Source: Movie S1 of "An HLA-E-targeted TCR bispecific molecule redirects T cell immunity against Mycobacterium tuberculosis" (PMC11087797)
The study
The authors built ImmTAB-inhA, a soluble two-ended molecule. One end is an engineered T cell receptor made to bind a peptide from the Mycobacterium tuberculosis protein inhA when it is presented on HLA-E; the other end is an anti-CD3 domain meant to engage T cells. They test what it does in cultures of human cells.

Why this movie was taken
Two kinds of A549 human lung epithelial cells, which carry their own HLA-E, are mixed in the same well. Red cells are Ag+ (transduced with full-length inhA); yellow cells are Ag− (not transduced). Blue cells are PBMC (blood mononuclear cells, which include T cells) from a healthy donor. ImmTAB-inhA is present at 10 pM; a companion movie has none. Live confocal imaging, single panel, one image every 30 min over 3 days, starting 7 h after PBMC were added, played at 15 frames per second. Green signal also appears; the caption does not say what it reports. No clock or scale bar is visible.

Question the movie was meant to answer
With ImmTAB-inhA present, what happens over time to the red and the yellow cells, and how do the blue cells behave around each?

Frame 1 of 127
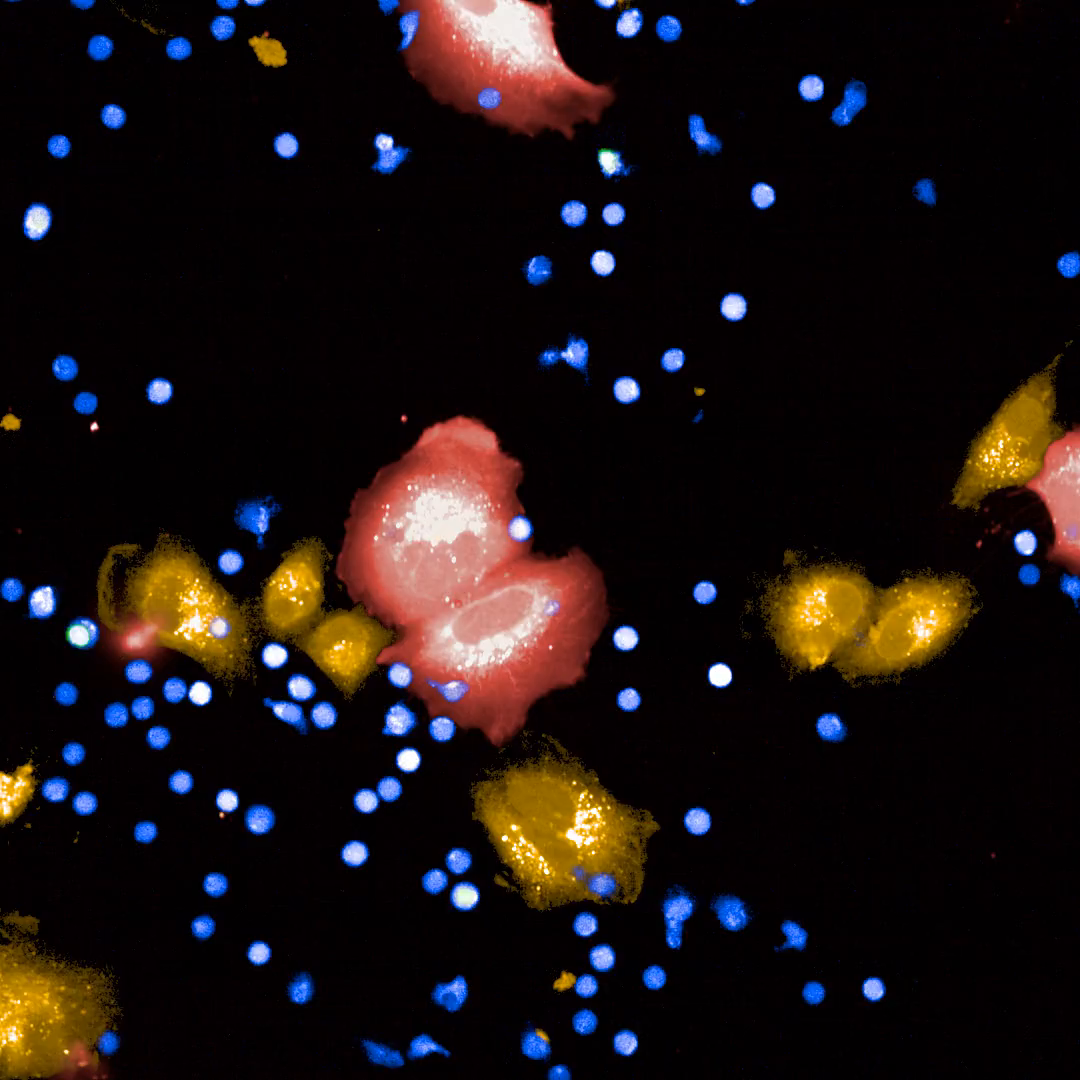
The system is a redirected-killing assay, in which A549 epithelial cells are the potential targets and donor PBMC supply the T cells. HLA-E normally displays mainly signal-sequence peptides from other HLA class I molecules, which NK receptors read. Ag+ cells also make inhA, so some of their HLA-E should carry the inhA peptide. ImmTAB-inhA should bind that complex with its TCR end and CD3 with the other, letting T cells of almost any specificity form a synapse and release perforin and granzymes. Ag− cells share the well, the drug and the PBMC but lack the peptide, so they test whether killing stays confined to antigen-bearing cells or spreads to neighbours.

Seven hours into co-culture, most targets look healthy. The central Ag+ pair is broadly spread and adherent, with clear nuclear outlines and bright perinuclear granules, probably vesicles; nearby Ag− cells are also flattened and intact. Most PBMC are small, round and scattered, as expected of resting lymphocytes, while a few are elongated, suggesting crawling cells or monocytes. Several touch or overlie targets of both types, but none has gathered into a cluster, so selective engagement is not yet evident. A few PBMC carry the additional, undefined signal, which I leave uninterpreted.

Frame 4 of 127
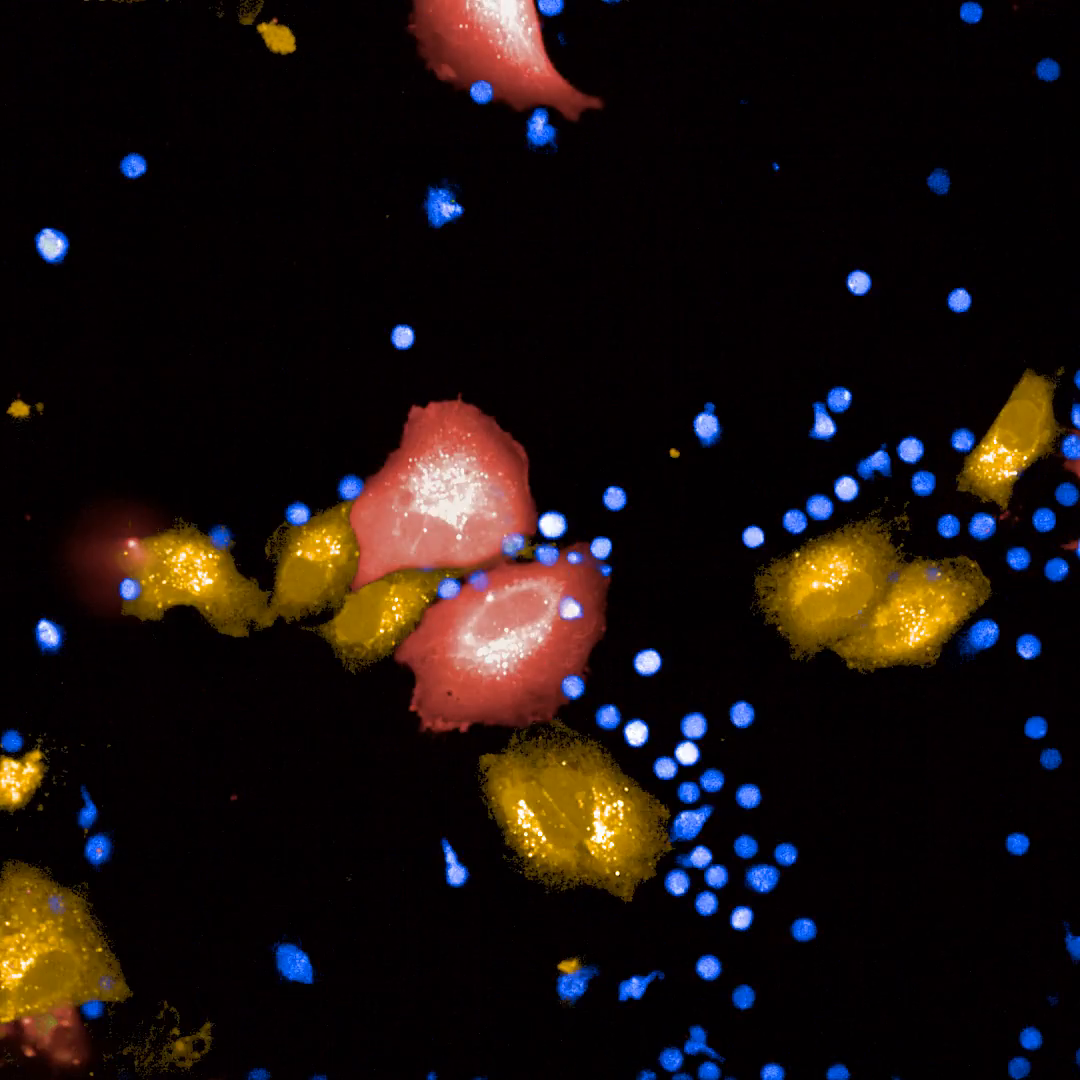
The T cells are probably still searching, with perhaps the first lasting contacts at Ag+ cells. Over this 1.5 h, several round PBMC appear along the border between the two central Ag+ cells and remain represented there in successive frames. That would fit early ImmTAB-bridged contacts, but the crevice could also simply trap loose cells, and 30 min sampling cannot show whether the same individuals stay.

Elsewhere, round PBMC clear from the area below the left-hand Ag− cells and collect loosely beside other Ag− cells and near an Ag+ cell at the right edge. These cells stay separate from one another, so weakly attached lymphocytes probably drifted or crawled there; position alone does not show target recognition. That right-edge Ag+ cell, already trailing thin retraction fibres at 7 h, draws almost entirely out of view, so its fate cannot be read.

No target in the central group visibly dies. The pair stays spread, and a neighbouring Ag− cell extends between them as their contact partly opens, which looks like ordinary epithelial motility. At the lower left, Ag+ material is already fragmented and vesicular by 8.5 h, with a faint body of the undefined signal inside it. It was probably dying before any PBMC group formed, so it cannot be counted as a redirected kill. The blurred Ag+ material beside the leftmost Ag− cell may be a rounded, detaching cell out of focus, but its fate is unclear.

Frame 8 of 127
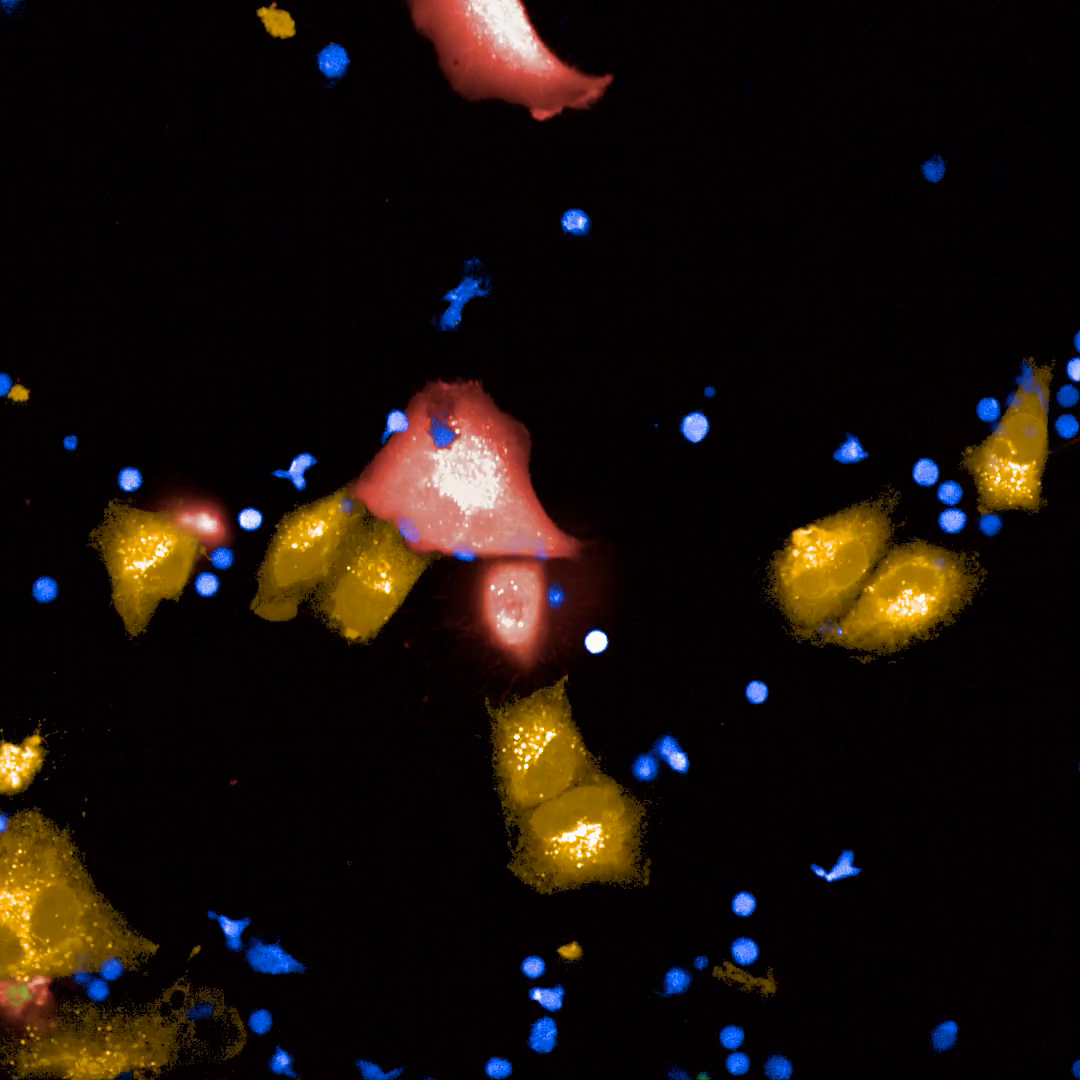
One Ag+ cell abruptly rounds up, most likely to divide. The lower cell of the central pair stays broadly spread until the last 30 min, then pulls into a small, tall body with a smooth outline, no blebs, and a dim central zone where its clear oval nucleus had been, as expected when the nuclear envelope breaks down and focal adhesions are released. A T cell hit could also collapse the cytoskeleton this fast, and PBMC touched this cell beforehand, but only one lies beside it now, with no cluster. Re-spreading as two daughters would settle it; blebbing and fragmentation would point to killing.

The upper Ag+ cell stays spread with several PBMC on it or along its edge, and the Ag− cells remain adherent, the lower pair simply sliding past each other. The loose PBMC crowd beside that pair disperses within 30 min, and PBMC in view fall to about half of their number at 7 h, which supports weak attachment rather than recognition. The blurred Ag+ material comes into focus as a compact body shifting across its Ag− neighbour, probably a rounded, poorly attached cell or remnant.

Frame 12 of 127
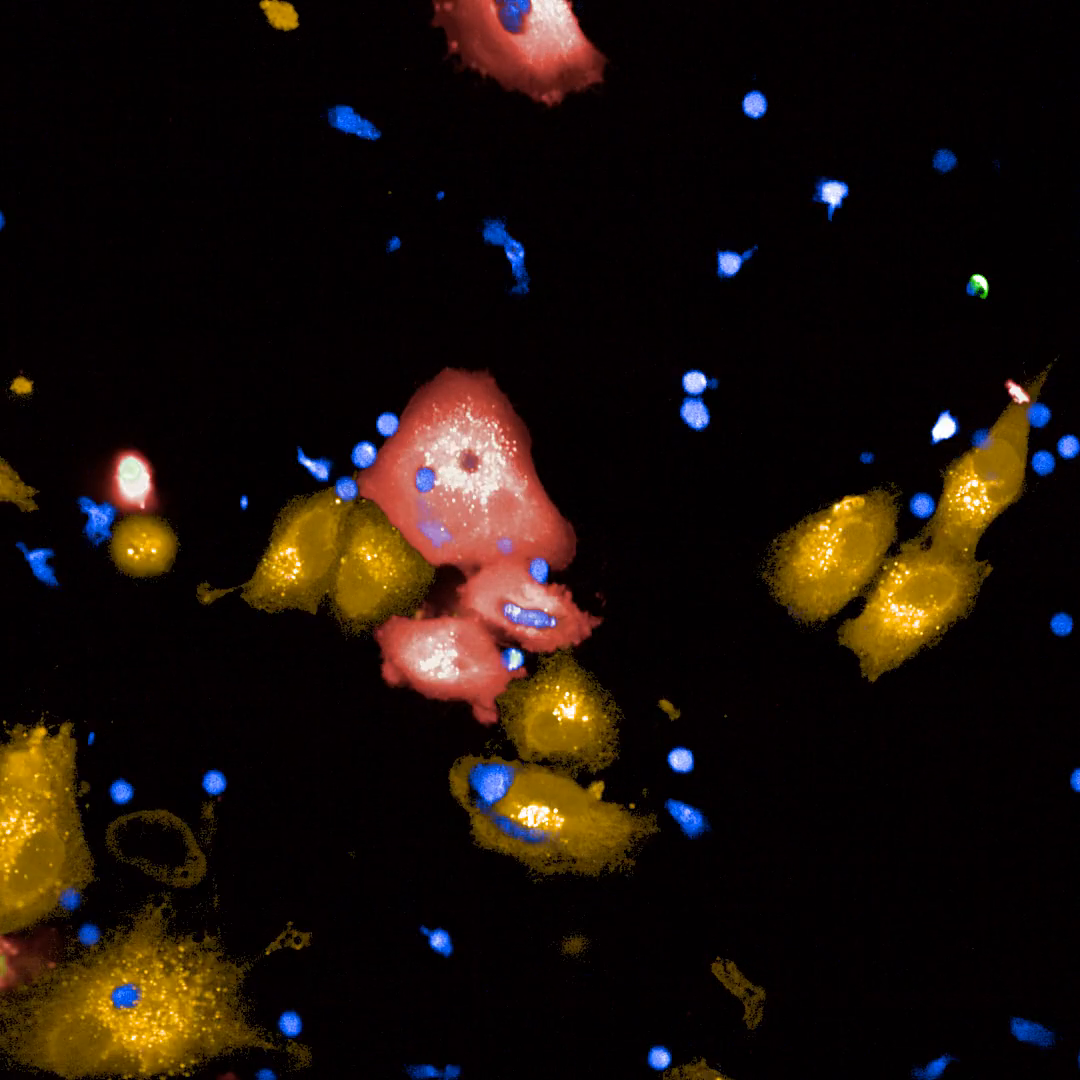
The rounded Ag+ cell was in mitosis: within 30 min it re-spreads as two adherent daughters. T cells may now be engaging one of them. Three PBMC gather tightly at its outer edge 1 h after the rounding, and by 12.5 h of co-culture an elongated one lies along its surface. That suits ImmTAB-bridged contact, in which CD3 signalling would stop a crawling T cell and flatten it, but the cluster has already loosened and both daughters remain intact.

The large upper Ag+ cell keeps several PBMC on or beside it without retracting, so any engagement here is not yet lethal. PBMC contact is not exclusive to Ag+ cells, since a large, elongated one, possibly a monocyte, covers part of a healthy Ag− cell.

The compact Ag+ body at the left brightens and gains a trace of the undefined signal, consistent with dying. Its Ag− neighbour rounds up in the last 30 min, and mitosis or injury are both possible.

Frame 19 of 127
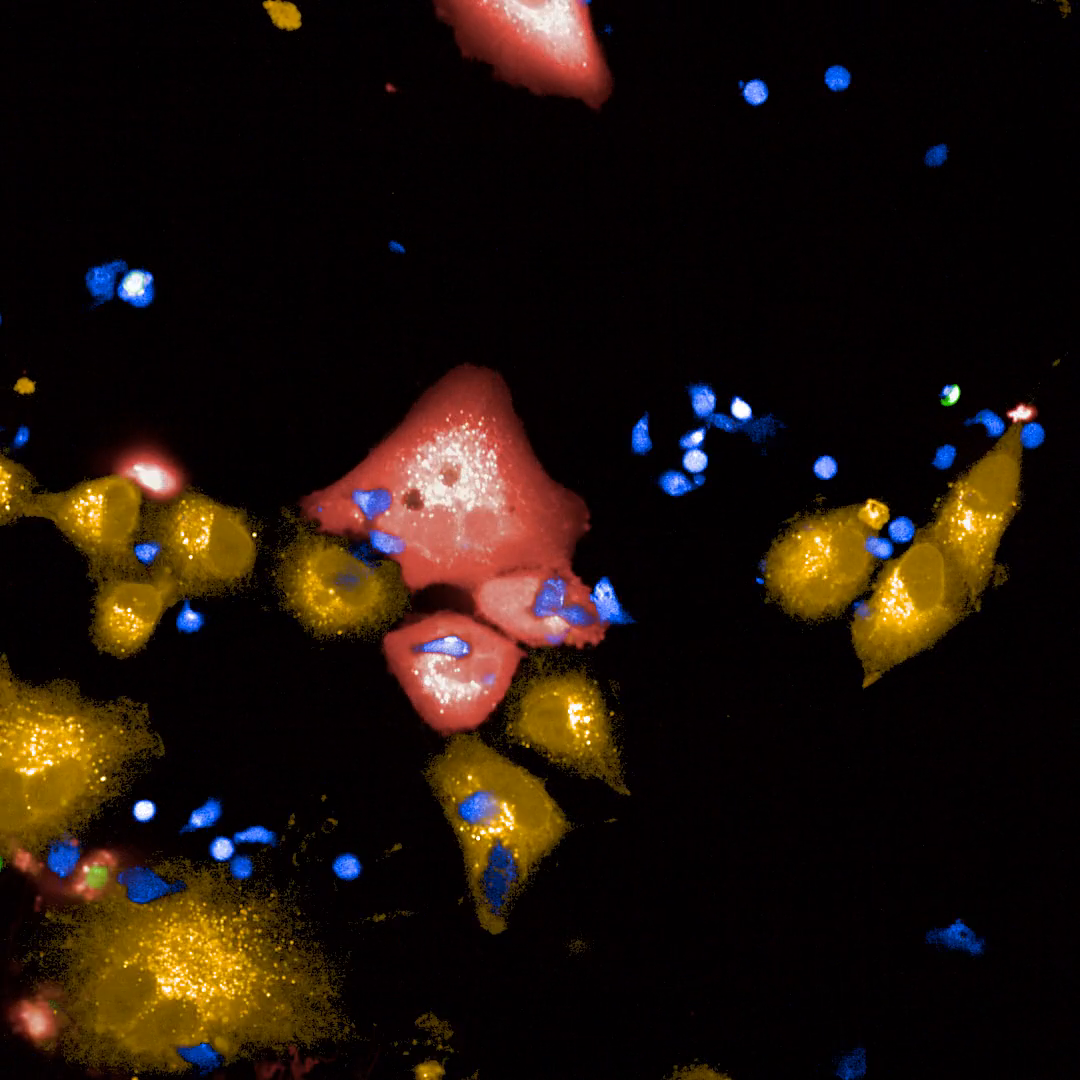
T cells now appear to hold longer contacts with Ag+ cells. From about 14 h to 16 h of co-culture, an elongated PBMC recurs on the lower Ag+ daughter, and PBMC stay represented on its sister, several irregularly shaped by the end. Flattening and lingering suit CD3-triggered synapses, though sampling cannot prove the same individuals stay. Both daughters and the large Ag+ cell remain adherent; the latter gains a second dark, vacuole-like hole, of uncertain meaning.

The fragmented Ag+ remains at the lower left move into fuller view, and the body of undefined signal inside them is now distinct. PBMC collect beside them only now, hours after this cell had already broken up, so these PBMC are more likely gathering around debris than causing the death. A second rounded Ag+ remnant appears below, its origin unseen.

The rounded Ag− cell was in mitosis: within 30 min it forms two daughters, which re-spread. Other Ag− cells stay intact even with PBMC on them, so contact alone is not killing them. A loose PBMC group also forms away from targets, so clustering alone is not evidence of recognition.

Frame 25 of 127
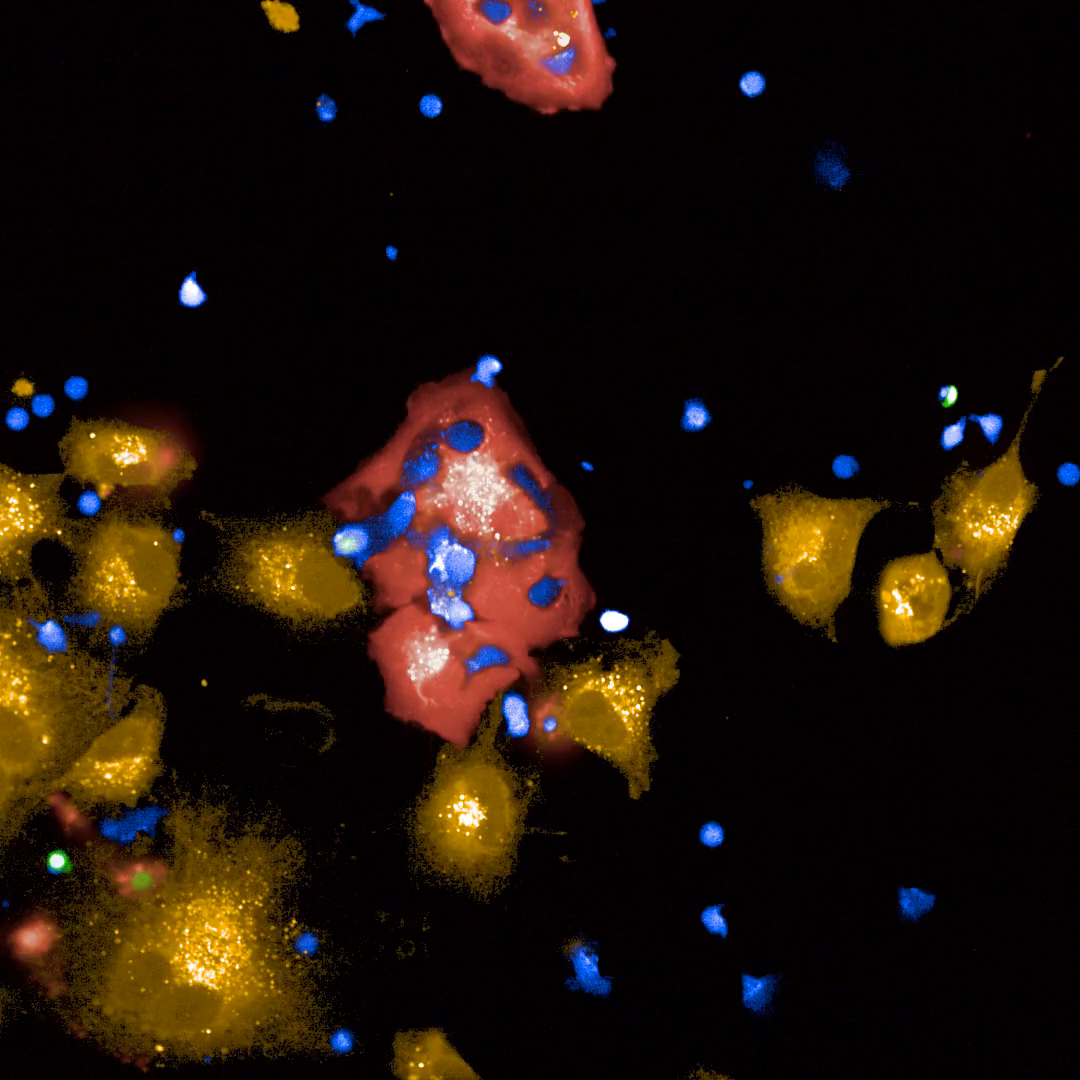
T cells make what is probably their first kill and then gather selectively on Ag+ cells, the first pattern here that fits ImmTAB-directed recognition. The right-hand Ag+ daughter, which already carried several irregular PBMC, collapses between 16 and 16.5 h of co-culture, becomes a lumpy body with PBMC against it, and dwindles to blurred remnants without re-spreading. It held only a few PBMC, so killing does not require a large cluster, but it had been in contact for hours, perhaps because sublethal hits must accumulate, as shown for cytotoxic T cells against solid-tumour cells (PMC8410835).

After that, PBMC on the large Ag+ cell rise from two or three to roughly ten by 19 h, many flattened or elongated, and the Ag+ cell at the top edge also acquires several. PBMC still cross Ag− cells but do not build up; even the similarly large Ag− cell at the lower left holds only passing ones, so target size alone is a poor explanation. The first engaged T cells may be recruiting others through chemokines such as CCL3 and CCL4.

The large Ag+ cell extends toward the vacated space, and it and the other daughter remain adherent. One right-hand Ag− cell rounds up at the end; mitosis is possible.

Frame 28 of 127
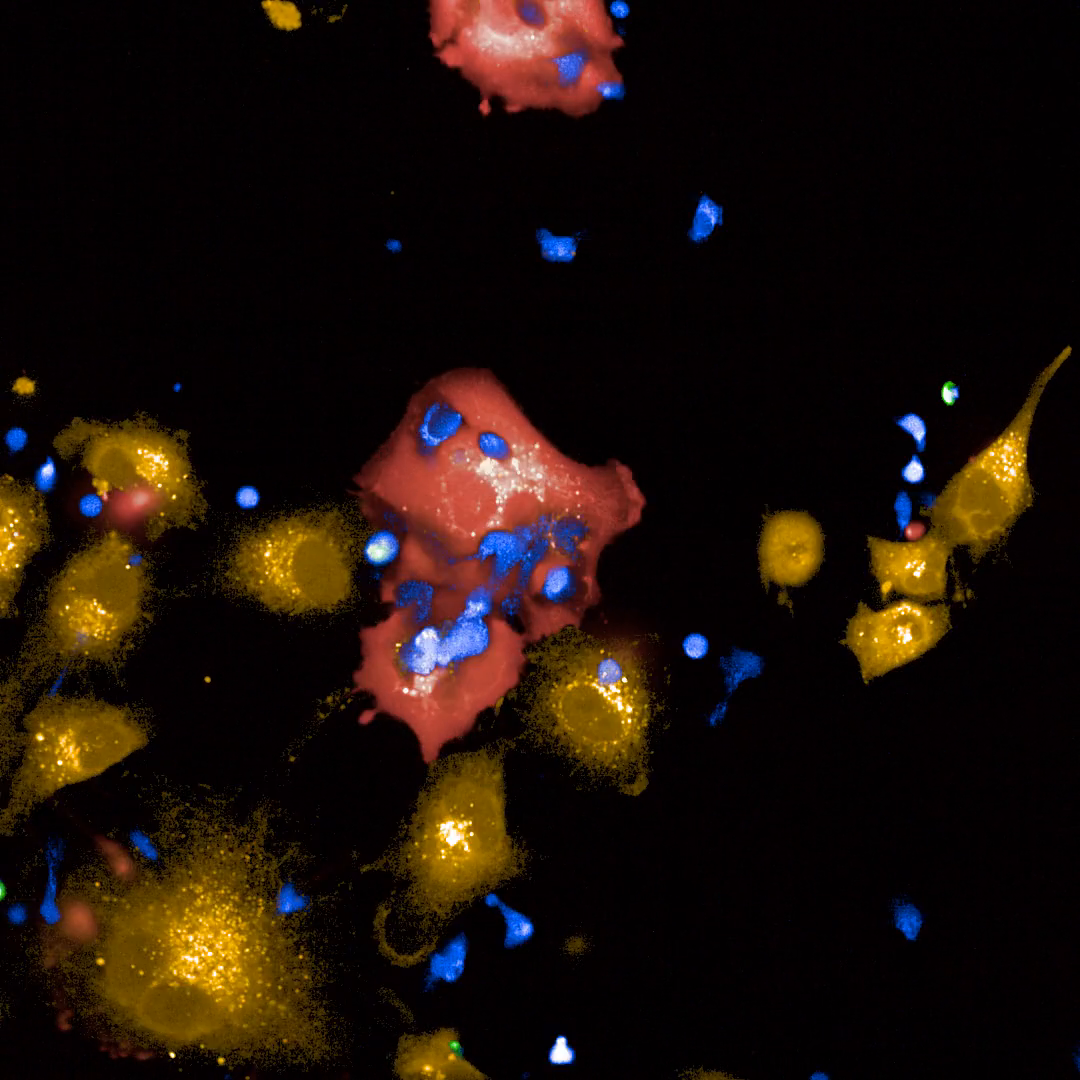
T cells are consolidating on the Ag+ targets, with PBMC scattered over the large Ag+ cell giving way by 20.5 h to an irregular, partly merged mass over its lower half and its junction with the surviving daughter, which carries a compact clump. Neighbouring T cells probably now share a contact zone, where CD3 signalling would spread and hold them. The large cell's cytoplasm looks patchy and darker there; early injury, or T cells displacing thin cytoplasm, could explain this. It still pushes out a broad protrusion, so it is engaged but not dead.

The collapsed daughter still has not re-spread, and only blurred material remains, which strengthens the case for a kill.

Ag− cells keep cycling. The rounded right-hand one proves mitotic, leaving two adherent daughters by 20 h, while its neighbour now rounds with no PBMC attached, probably to divide. The Ag− cell bordering the Ag+ cluster stays spread with a PBMC on it, so there is no visible bystander damage.

